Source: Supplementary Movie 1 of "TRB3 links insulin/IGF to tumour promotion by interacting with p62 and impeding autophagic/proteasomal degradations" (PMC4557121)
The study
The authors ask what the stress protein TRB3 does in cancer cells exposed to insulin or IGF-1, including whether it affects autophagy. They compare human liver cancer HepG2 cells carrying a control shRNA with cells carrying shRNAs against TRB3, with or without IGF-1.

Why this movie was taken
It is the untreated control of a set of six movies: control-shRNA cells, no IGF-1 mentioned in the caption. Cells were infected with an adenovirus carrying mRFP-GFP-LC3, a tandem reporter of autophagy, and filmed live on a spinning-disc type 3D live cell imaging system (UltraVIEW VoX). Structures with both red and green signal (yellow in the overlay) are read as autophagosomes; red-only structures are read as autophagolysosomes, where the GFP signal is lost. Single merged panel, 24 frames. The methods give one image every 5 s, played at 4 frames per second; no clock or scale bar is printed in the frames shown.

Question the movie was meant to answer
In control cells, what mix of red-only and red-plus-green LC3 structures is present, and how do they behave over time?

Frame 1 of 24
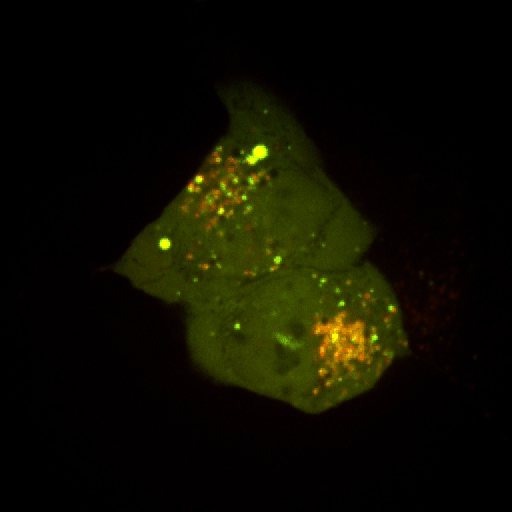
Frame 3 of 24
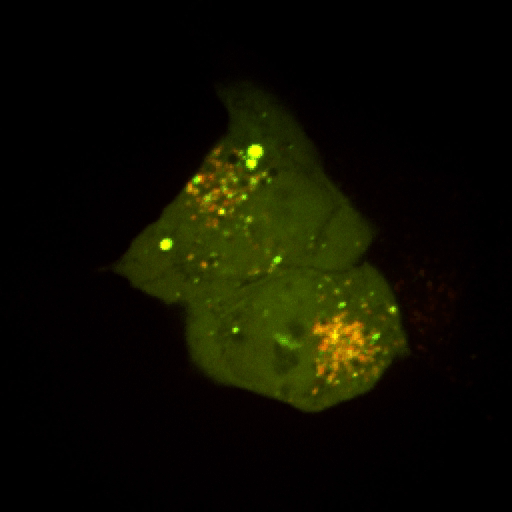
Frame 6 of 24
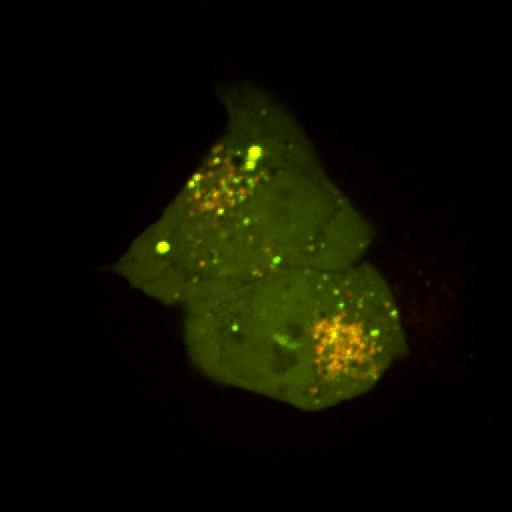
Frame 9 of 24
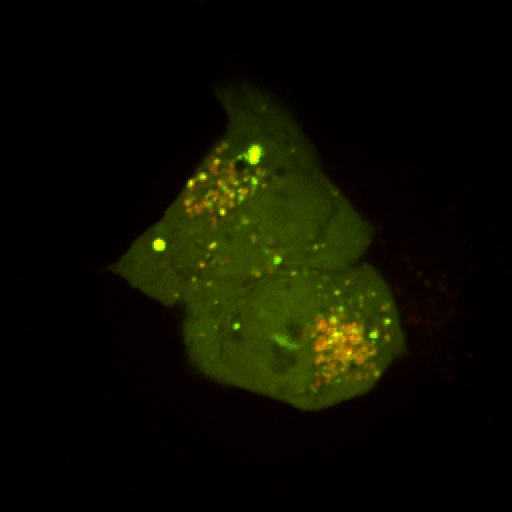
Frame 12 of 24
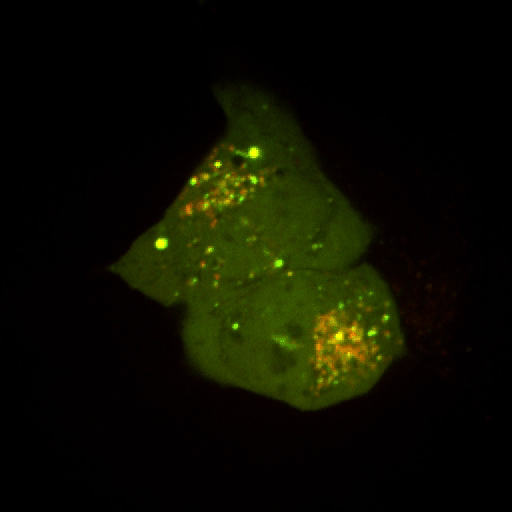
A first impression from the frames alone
Fixed GFP-rich strand between two nucleolus-like bodies. Seen: an irregular GFP-rich strand keeps its place between two dark bodies in all frames, while cytoplasmic vesicles reshuffle, and shows little mRFP excess. Established: soluble tagged LC3 can enter nuclei. Inference: this may be an LC3-containing assembly beside nucleoli rather than an autophagosome. A GFP excess is not expected from a 1:1 tandem protein in a neutral compartment unless mRFP is immature, cleaved or quenched. A cytoplasmic infold or autofluorescence could look the same. The scheme of dual-signal and red-only structures does not cover it.

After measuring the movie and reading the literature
Motionless autophagy-marker body wedged between nucleolus-like dark bodies
In one untreated liver cancer cell, a spindle-shaped clump of the autophagy reporter stays put for the whole movie between two dark bodies that look like nucleoli, while nearby vesicles move; it carries both colours in about the proportion of several other bright spots in the movie, and whether it is inside the nucleus, in a fold of it, or above or below it cannot be told.

What could not be tested comes first: there is no DNA, lamin or nucleolar marker and no z-stack, so nuclear position and cause remain open. What is seen is one object, in one cell, in all 24 frames.

The lower cell contains a spindle-shaped concentration of the LC3 reporter between two dark bodies. It is about 40 by 14 pixels, unsaturated, and brighter than its surroundings by about 60% in GFP and 40% in mRFP. It holds its place relative to the upper dark body to about one pixel, and its pattern stays correlated with frame 1 (0.82 at the end) while vesicle regions fall to 0.29-0.55. It is not perfectly fixed: it shifts by about 3 pixels relative to the lower body.

The emphasis on GFP is only half right, since the strand is plain in red. Its excess green-to-red ratio (about 2) exceeds that of the diffuse pool (about 1.4), but several other spots share it (1.94-2.40), while spots in and near the vesicle clusters are lower. The ratio needs no missing or immature mRFP particular to this body. The authors' dual-colour class would formally include it; what that class leaves out is a possible nuclear site.

Is it nuclear? The oval is poor in vesicles, and the dark bodies exclude both colours, like those in outlined nuclei of other movies. Persistent spots lie within nuclear outlines, in projection, in 3 of 5 other movies, but the strand recurs in none. Against: the nuclear edge here is faint, no clear nuclear enrichment is seen, the inferred size is small for a HepG2 nucleus, and spots in Movie 7 are less green than the diffuse pool, so nuclear spots share no colour signature. I put intranuclear accumulation at about 50% and a fold or overlap at about 38%; p62 bodies enclosed in nuclear folds are published.

The source paper shows the strand unremarked in Fig 3c, and Fig 5h shows p62-poor endogenous LC3 patches in one TRB3-depleted nucleus. The passages read describe no nuclear LC3 structure. The nearest known result is the soluble nuclear pool of LC3 reporters in large complexes; nucleolar LC3B is also reported. What would be left as new is the lasting elongated shape. I did not see it in eight searches of titles and abstracts, which is weak evidence of absence.

Overall: a real object, of uncertain compartment, most likely an accumulation of a known protein pool. A z-stack with DNA and lamin markers, and lipidation-defective LC3, would decide it. Interest is low to modest.

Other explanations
(1) Cytoplasmic LC3 material in a nuclear groove or invagination, or a body pressed above or below the nucleus (about 38%). FOR: one optical plane; spots outside the vesicle clusters have the same colour ratio; some vesicles project over the oval near its edge; p62 bodies enclosed in nuclear invaginations are published in liver cell lines after genotoxin. AGAINST: no connecting fold visible, and it holds position relative to the upper dark body. Not testable without z or lamin. (2) The dark bodies are vacuoles or lipid droplets and the strand is cytoplasmic membrane or phagophore (about 8%). FOR: no nucleolar marker; small dark holes also occur elsewhere in the cell. AGAINST: similar large dark bodies lie in outlined nuclei of other movies. (3) Autofluorescence or bleed-through (about 2%). FOR: no uninfected cell shown. AGAINST: excess in both channels at the ratio of other reporter spots. (4) Compression or display artefact (about 2%). FOR: codec stripes visibly step the ratio images of Movies 2 and 4. AGAINST: stable in 24 frames, in both channels, unsaturated, and visible in print in Fig 3c.

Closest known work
Nearest, PMC2843706 (opened in passages): EGFP-LC3 and tandem LC3 are about 1.8-fold enriched in the nucleus, cross slowly and diffuse as if in about 950 kDa complexes. Same: nuclear pool of the same kind of reporter. Left as new: a lasting, elongated accumulation rather than a mobile pool, if it is nuclear at all. PMC4574774 (opened in passages): endogenous LC3B in nucleolar regions, LC3A and LC3C in nuclei of cancer lines. Same: LC3 in and near nucleoli. Differs: here the dark bodies exclude the reporter. PMC7963068 (opened in passages): p62 bodies in nuclear invaginations and LC3 around micronucleus-like structures after genotoxin. Differs: induced, mainly p62. Not opened, abstracts only: PMC13622259 (nuclear LC3 interactome), PMC12751070 (nuclear p62 condensates).

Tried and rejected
Green excess unique to the strand: rejected, f1, f2, f3 and f4 are similar or higher. Green excess as a shared mark of nuclear spots: rejected, Movie 7 goes the other way. Green black-level offset: dark-body pixels have slope 1.3-1.5 with near-zero intercept, strand pixels 1.95-2.4, so offset alone does not explain it; non-linear display not excluded. Bleaching as the cause: the ratio was already 1.85 against 1.25 in frame 1. Elongated strands in five other movies: persistence map (its printed list was cut off, so other8 and other9 were read from the map image) and zooms of 4 nuclei found none between nucleolus-like bodies. Two faint Movie 2 candidates failed the 10% test (0/24, 1/24 frames). The upper-cell big1 reading in a check missed its target and is not used. Checks were cropped too low; replaced by a check.

